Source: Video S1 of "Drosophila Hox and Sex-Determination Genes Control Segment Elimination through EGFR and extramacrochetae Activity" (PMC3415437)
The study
Adult Drosophila males lack the seventh abdominal segment (A7), while females have it. The authors film living pupae and use genetics to ask how this sex difference arises, comparing A7 with the neighbouring A6, which is kept in both sexes.

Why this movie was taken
It is part of the basic description of a male pupa with no experimental perturbation. The adult abdominal epidermis comes from nests of small diploid cells, the histoblasts, set among large polytenic larval epidermal cells. Each half-segment has an anterior and a posterior dorsal nest. Genotype esg-Gal4 UAS-nls-myc-GFP: nuclear GFP (green) marks histoblasts; larval epidermal cells are not deliberately labelled. Single panel, confocal maximum projections, every 10 min. The caption gives about 15-27 h after puparium formation (the related figure says about 15-29 h). By the paper's convention posterior is at the top, so A7 should be the uppermost labelled segment and A6 the next below; the frames carry no labels. No clock or scale bar.

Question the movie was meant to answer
How do the dorsal histoblast nests of A7 and A6 behave over this period in a male, and do the two segments differ?

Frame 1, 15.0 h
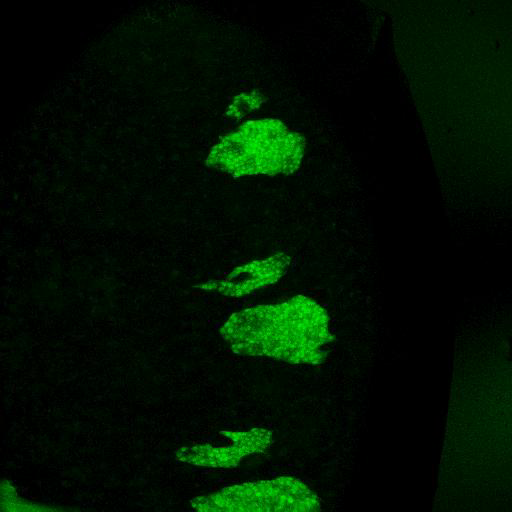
The abdominal epidermis is being rebuilt. In each half-segment, small diploid histoblasts form an anterior and a posterior dorsal nest among large polytenic larval cells. From other work, histoblasts divide quickly after pupariation, then spread while larval cells are extruded basally and eaten by hemocytes, so the epithelium stays sealed during the exchange. The movie asks whether male A7 follows this programme like A6 or departs from it, for instance in nest growth, spreading, larval-cell replacement or histoblast survival.

At 15 h the nests are still separate islands, and the unlabelled expanses between them should be larval epidermis. Their fine-grained nuclear GFP shows many tightly packed small cells, so divisions have already expanded each nest. In each segment the larger nest is anterior and the smaller posterior, matching the stated orientation: A7 at the end, then A6, then probably A5. The posterior nests of A7 and A6 enclose dark gaps, and the next one is notched, probably where larval cells remain.

A7 already has the smallest nests, its posterior one a small ragged ring, although its anterior nest is only moderately smaller than A6's. Curvature of the abdominal tip may foreshorten A7, so this is a starting difference, not yet evidence of different behaviour.

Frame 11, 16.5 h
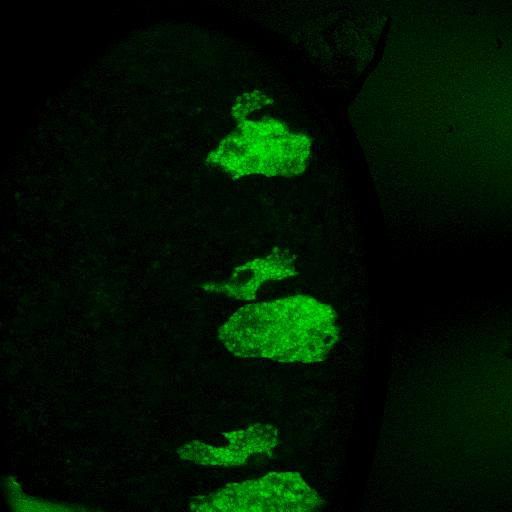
The histoblasts are moving from compact growth to invading the larval epidermis. In A6, the posterior nest's outer margin frays into short rows of spaced nuclei, most clearly from about 16 h, as border cells advance. From other work, such cells crawl by actin-rich protrusions, which a nuclear marker cannot show. The anterior A6 nest widens slightly, and a notch in its flank-side edge closes into small dark holes. The histoblasts have probably surrounded a few larval cells there; their extrusion is not visible.

A7 follows the same programme. Its small posterior ring fills in by about 15.4 h, so A7 closes the gap it enclosed while A6's is still open, probably as a larval cell there leaves. The filled nest then loosens and bends toward the anterior nest, and by 16.5 h an arc of nuclei joins the two through a narrow bridge on the midline side, leaving an open bay beside it. A6's two nests are still separate. A7's nests also began about three times closer together than A6's, so their early fusion shows that male A7 is not delayed rather than that it is faster. There is no clear sign of nest loss. Larval cells probably still fill most of the unlabelled space between segments.

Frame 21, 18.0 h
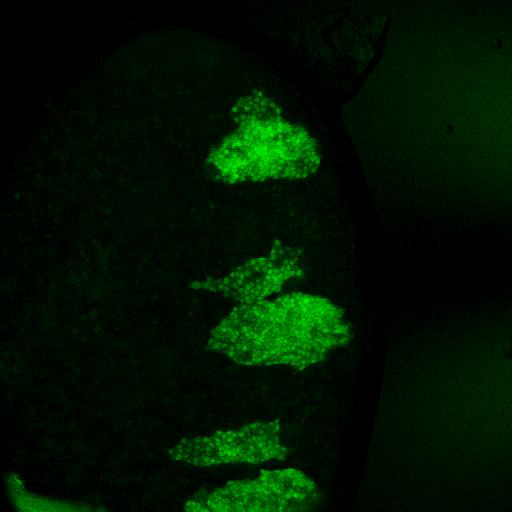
The histoblasts are now replacing larval cells inside and between their nests, as well as advancing at the margins. The gap enclosed by A6's posterior nest is largely filled by about 17.2 h, and A5's deep notch is lost more gradually. Closure this quick suggests that trapped larval cells were extruded while neighbouring histoblasts closed ranks, though a nuclear marker cannot show the extrusion itself. Histoblast nuclei in the posterior nests also become more widely spaced, so these nests seem to grow by cell spreading as well as by division. A6's anterior nest extends both toward the midline and the flank, its small flank-side holes shrink, and it now meets the posterior nest, leaving a flank-side cleft.

A7 histoblasts fill the bay beside their bridge, making the junction broad. Larval replacement therefore works in male A7 too, and no nest loss is visible. However, its anterior nest widens less than A6's, a possible first difference that tip curvature may exaggerate.

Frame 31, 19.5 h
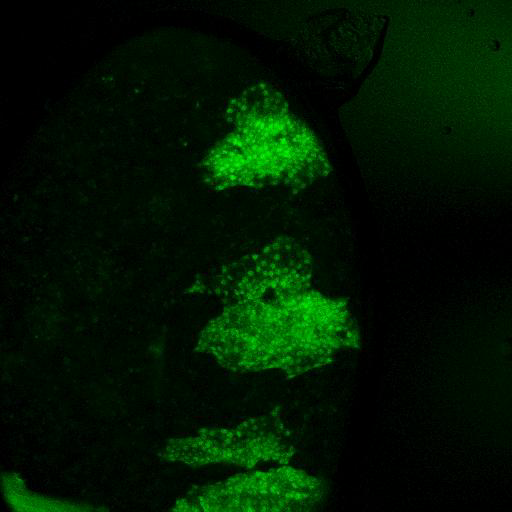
The A6 histoblasts are turning their two nests into one continuous sheet, trapping larval epidermis as they do so. They close the flank-side end of the cleft by about 18.4 h, leaving a rounded hole that is still open, and no smaller, at 19.5 h. It probably holds one or a few larval cells not yet extruded, so fusion outpaces larval-cell removal here. Another small gap is enclosed at the flank edge of the anterior nest. The posterior A6 histoblasts push further backward and their nuclei stand farther apart, so cell spreading contributes to this advance. In other work on this epidermis, division is the main source of growth and cells at the nest periphery are larger (PMC8967408), so sparse nuclei at the margin need not mean that division has stopped.

A5's nests make their first narrow contact from about 18.5 h, where a point of the posterior nest reaches the anterior one; the cleft on the midline side of it stays open, and the gap on its flank side narrows by 19.5 h.

A7 histoblasts spread too: the posterior lobe broadens around a sparse centre, and the anterior nest frays along its front edge and advances toward the flank. Because the anterior nests of A7 and A6 now widen by similar proportions, the earlier hint that A7 spreads less is weakened. Male A7 still shows no nest loss or arrest.

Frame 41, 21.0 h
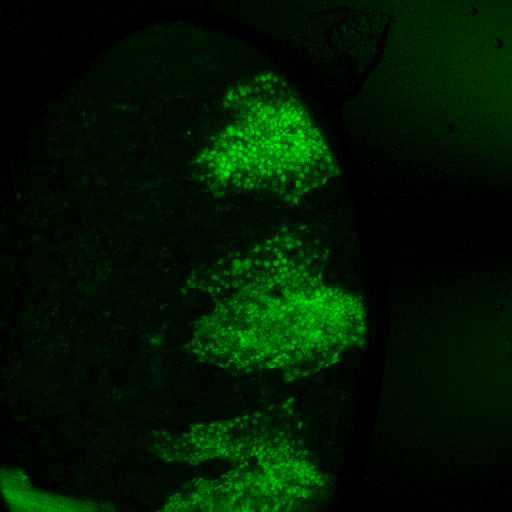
The histoblasts keep exchanging larval for adult epidermis in all three segments. A5 now broadens the narrow contact between its nests: they fuse toward the flank by about 20 h, leaving a small hole and a cleft open toward the midline, the stage A6 passed earlier. A6's trapped hole is widest at about 19.7 h, then shrinks unevenly to roughly half by 21.0 h but does not close, so the larval cells it probably holds leave well after the nests fuse. A6's posterior histoblasts spread into wide-spaced rows while A7's anterior margin advances as a pointed front, narrowing the larval strip between the segments from both sides, by nearly half at its narrowest.

A7 still expands without nest loss. At its front edge, histoblasts enclose a small gap from about 20.2 h, which is smaller by 21.0 h. Its anterior nest loosens into coarser, separately visible nuclei, whereas A6's anterior nest stays finely packed. This could mean that A7 cells spread with less division, but tip curvature or focus could contribute, and division is not resolved here.

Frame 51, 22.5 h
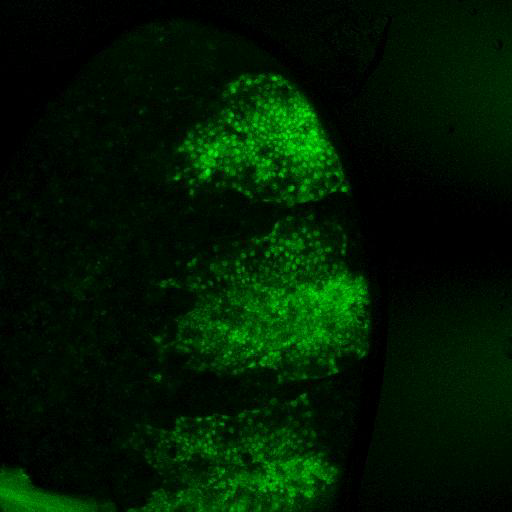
The histoblasts of A6 and A7 complete most of the merger between their own nests, while those of A5 follow, and all close in on the larval strips between segments. A6's remaining hole disappears by about 22.1 h and its midline cleft largely fills, so the larval cells trapped there have probably been extruded. A5's midline cleft breaks up into small holes, but its flank-side hole stays open. A6's posterior histoblasts advance backward and toward the flank as A7's front comes forward, narrowing the strip between them by more than half beside the flank.

A7 still behaves as an expanding tissue: it moves toward the midline and fills out its posterior notch. From about 22.1 h its ragged front becomes a smoother edge lined by nuclei, and A6's front smooths near the flank. The compressed larval cells, or an actin cable along the boundary, might straighten these margins; neither is labelled.

Small gaps appear among A7's anterior nuclei, while A6's anterior nest stays finer-grained. A7's countable nuclei nevertheless increase about as fast as its area, from roughly 200 to 235, so the sheet is not thinning overall. Some of that rise may be nuclei becoming easier to separate, but it gives no support for arrested division or cell loss.

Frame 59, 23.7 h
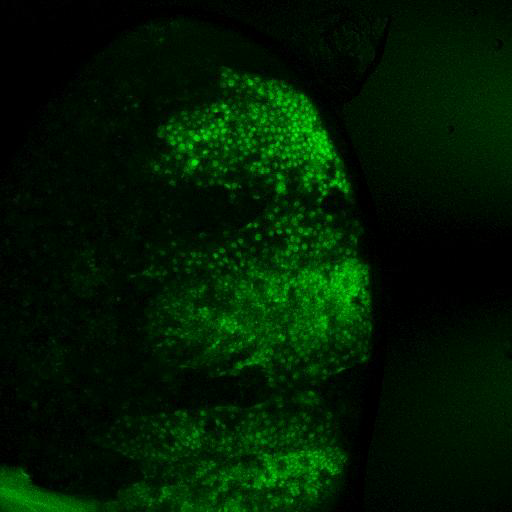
The histoblasts now meet across both segment borders, so the adult epithelium begins to join from segment to segment. A6's posterior histoblasts and A7's front close the last of the larval strip near the flank between about 22.8 and 23.1 h, and the contact broadens into a bridge of widely spaced nuclei by 23.7 h. A7's smooth front breaks up there as they meet, as expected if the larval cells, or any cable holding it straight, are lost. A small hole remains at the flank and a wide bay toward the midline, probably both still larval. A6's front and A5's rear follow less than an hour later: their opposing points touch at about 23.1–23.4 h, and nuclei bridge the narrow contact by 23.7 h.

A7 thus completes fusion with its neighbour while still advancing toward the midline, again without visible nest loss. Its nuclei now look larger and more evenly spaced than those of A6's fine-grained anterior nest. That fits fewer divisions in A7, or cell flattening; A7's countable nuclei still increase about in step with its area, so neither a general thinning nor a loss of cells has begun.

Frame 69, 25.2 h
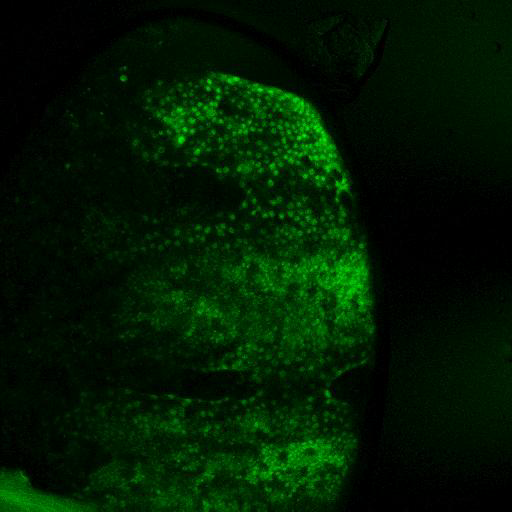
The adult sheet consolidates near the flank across both segment borders. The A6–A5 contact is a broad bridge of nuclei from about 24 h. It separates a larval pocket at the flank from a long cleft toward the midline, both edged by smooth margins at 25.2 h, so fusion again outruns larval-cell removal. The A7–A6 bridge extends toward the midline, its flank hole narrows to a slit, and A6's posterior histoblasts shift backward, narrowing the remaining bay.

A7 is still spreading. It reaches further toward the midline, fills its posterior notch by about 24.8 h and gains a smooth rear edge, probably against compressed larval cells or the terminal tissue. Its central nuclei now do separate further, falling by nearly a fifth in number per area since 23.7 h, and a gap within the sheet widens, while A6's anterior region stays finely packed and A7's own flank stays dense. Spreading with fewer divisions would explain this; in other work dorsal abdominal histoblasts begin to stop dividing at about 24 h (PMC8967408), so slowing division need not be special to A7. Scattered cell loss could also thin the sheet, but no histoblast is clearly seen to leave, and A7 has not collapsed.

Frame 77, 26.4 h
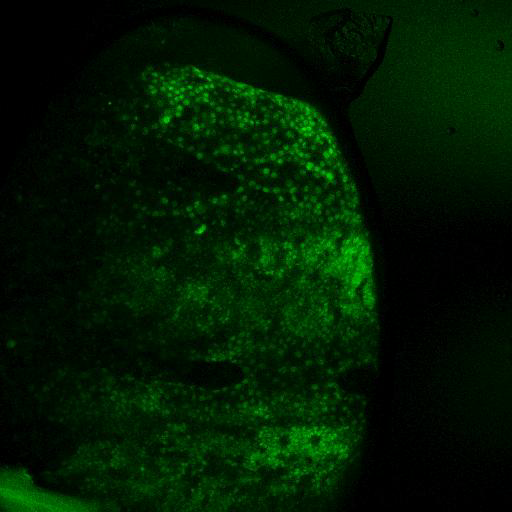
The histoblasts are now sealing A7 to A6 from the flank inward. The remaining flank slit closes by about 25.6–25.8 h, probably as its last larval cells leave, and widely spaced nuclei then run unbroken across the segment border. The midline-side bay narrows as its two margins approach, but its tip stays nearly in place and the bay remains open. Between A6 and A5, the flank pocket and the midline cleft both shrink but stay open, so larval cells there are probably cleared later.

A7 fills its posterior midline corner and keeps a smooth rear edge, but reaches little further toward the midline. Its internal gap becomes less distinct, but its central nuclei are sparser still and its flank begins to thin too, beside A6's fine-grained anterior region. Male A7 therefore still builds and joins an adult epithelium, with no collapse by 26.4 h. In A6 near the border, a faint elongated body drifts toward the midline from about 25.8 h, then becomes bright and compact at 26.4 h. A crawling hemocyte that carries engulfed GFP would fit, but its identity is not marked.

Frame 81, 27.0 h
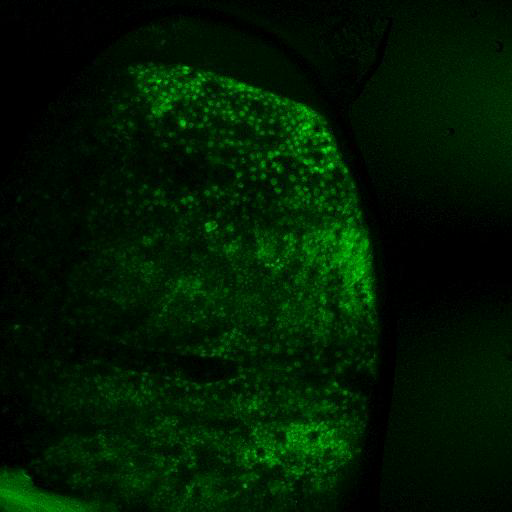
A7 histoblasts are still spreading, and A6 moves up to meet them. A7's posterior midline corner reaches a little further toward the midline, weakening the impression at 26.4 h that this advance was stalling. A6's rear margin shifts toward A7, so the remaining bay narrows and becomes less distinct but stays open, probably with larval cells still inside. Between A6 and A5, the flank pocket and the midline cleft both shrink slightly but stay open.

The bright body in A6 persists throughout, changing from compact to ring-like and dimming a little by 27 h. It moves one to two nuclear spacings between frames, first toward the midline and backward, then back toward the flank, and closes on a smaller GFP-bearing body that stays nearly in place. Such wandering favours a motile hemocyte digesting engulfed GFP over a cell dying in the epithelium, though no hemocyte marker is present.

A few bright clumps and small gaps appear among A7's sparse nuclei. Some histoblasts there could be dying or leaving, but none can be followed out. At 27 h male A7 is present, joined to A6 and sparser than it; its elimination is not seen.

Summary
Histoblasts replace the larval epidermis by dividing, spreading and closing over larval cells, which other work shows are extruded and engulfed by hemocytes (PMC8967408). At 15 h, tightly packed histoblasts form separate anterior and posterior nests in A7, A6 and A5, with A7's the smallest. From about 16 h their margins fray and advance. The two nests within each segment join by 16.5 h in A7 and about 18 h in A6; A5's touch at one point from about 18.5 h and fuse broadly at about 20 h. Fusion outpaces larval-cell removal, leaving gaps that mostly close within hours; A6's widens until about 19.7 h and closes by about 22.1 h.

A7 meets A6 near the flank at about 23 h, and A6 meets A5 less than an hour later, with nuclei bridging by 23.7 h. The A7–A6 flank slit seals by about 25.8 h, while the A6–A5 flank pocket is still open at 27 h. Histoblasts keep advancing toward the midline. At 27 h, larval pockets probably still remain between segments. Male A7 becomes a sparse sheet joined to A6. Its histoblasts show no clear elimination, and the extrusion of larval cells is inferred from closing gaps.

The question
The movie answers partly. Male A7 and A6 follow the same programme: their nests spread, fuse within the segment (16.5–18 h) and join each other near the flank (about 23 h). They differ in size and density. A7's nests are smaller at 15 h, its anterior nest having about three quarters of the area of A6's. From 21 h its nuclei look coarser than those of A6's anterior region. Until about 23.7 h A7's countable nuclei rise in step with its area, so it is still gaining cells or at least not thinning; afterwards its centre loses about a third of its nuclei per area by 27 h. Male A7 therefore probably forms fewer histoblasts and then spreads them thinner, although divisions and deaths were not resolved, A6's packed nuclei could not be counted, and tip curvature distorts areas. A7 is still present at 27 h, so its loss must be completed later; the paper's later film of the same kind still shows A7 at about 32 h. Without a female, the movie cannot show that the difference is sex-specific.

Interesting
1. Fusion within segments runs from posterior to anterior, but the starting gaps between nests rise in the same order, smallest in A7 and largest in A5, so geometry may explain it. Between segments, the A7–A6 strip closes slightly before the A6–A5 strip although it looks about a tenth wider at 15 h. Posterior larval cells might be removed earlier, or the margins facing each other across the A7–A6 border might advance faster. I am fairly confident of the order in this pupa, but not of the cause. Filming several males and females with a membrane marker would test it.

2. A6's posterior histoblasts also become sparse and coarse (18–25.2 h), resembling A7 more than their anterior neighbours. In other work cells at the nest periphery are larger than those at its centre (PMC8967408), so sparseness may reflect spreading at an advancing edge as well as segment identity. I am fairly sure of the pattern. Counting divisions and cell areas by compartment, in both sexes, would separate these explanations.

3. Facing margins become smooth before they join (22.5 h), and the margins of the A6–A5 pockets are smooth at 25.2 h. A contractile actomyosin cable or compressed larval cells could straighten them. From other work, larval cells also crawl, at first toward the posterior (PMC3314956), and could reshape the borders. I am confident of the smoothing, but the mechanism is a guess. Imaging myosin and E-cadherin, then cutting the boundary with a laser, would test for tension.

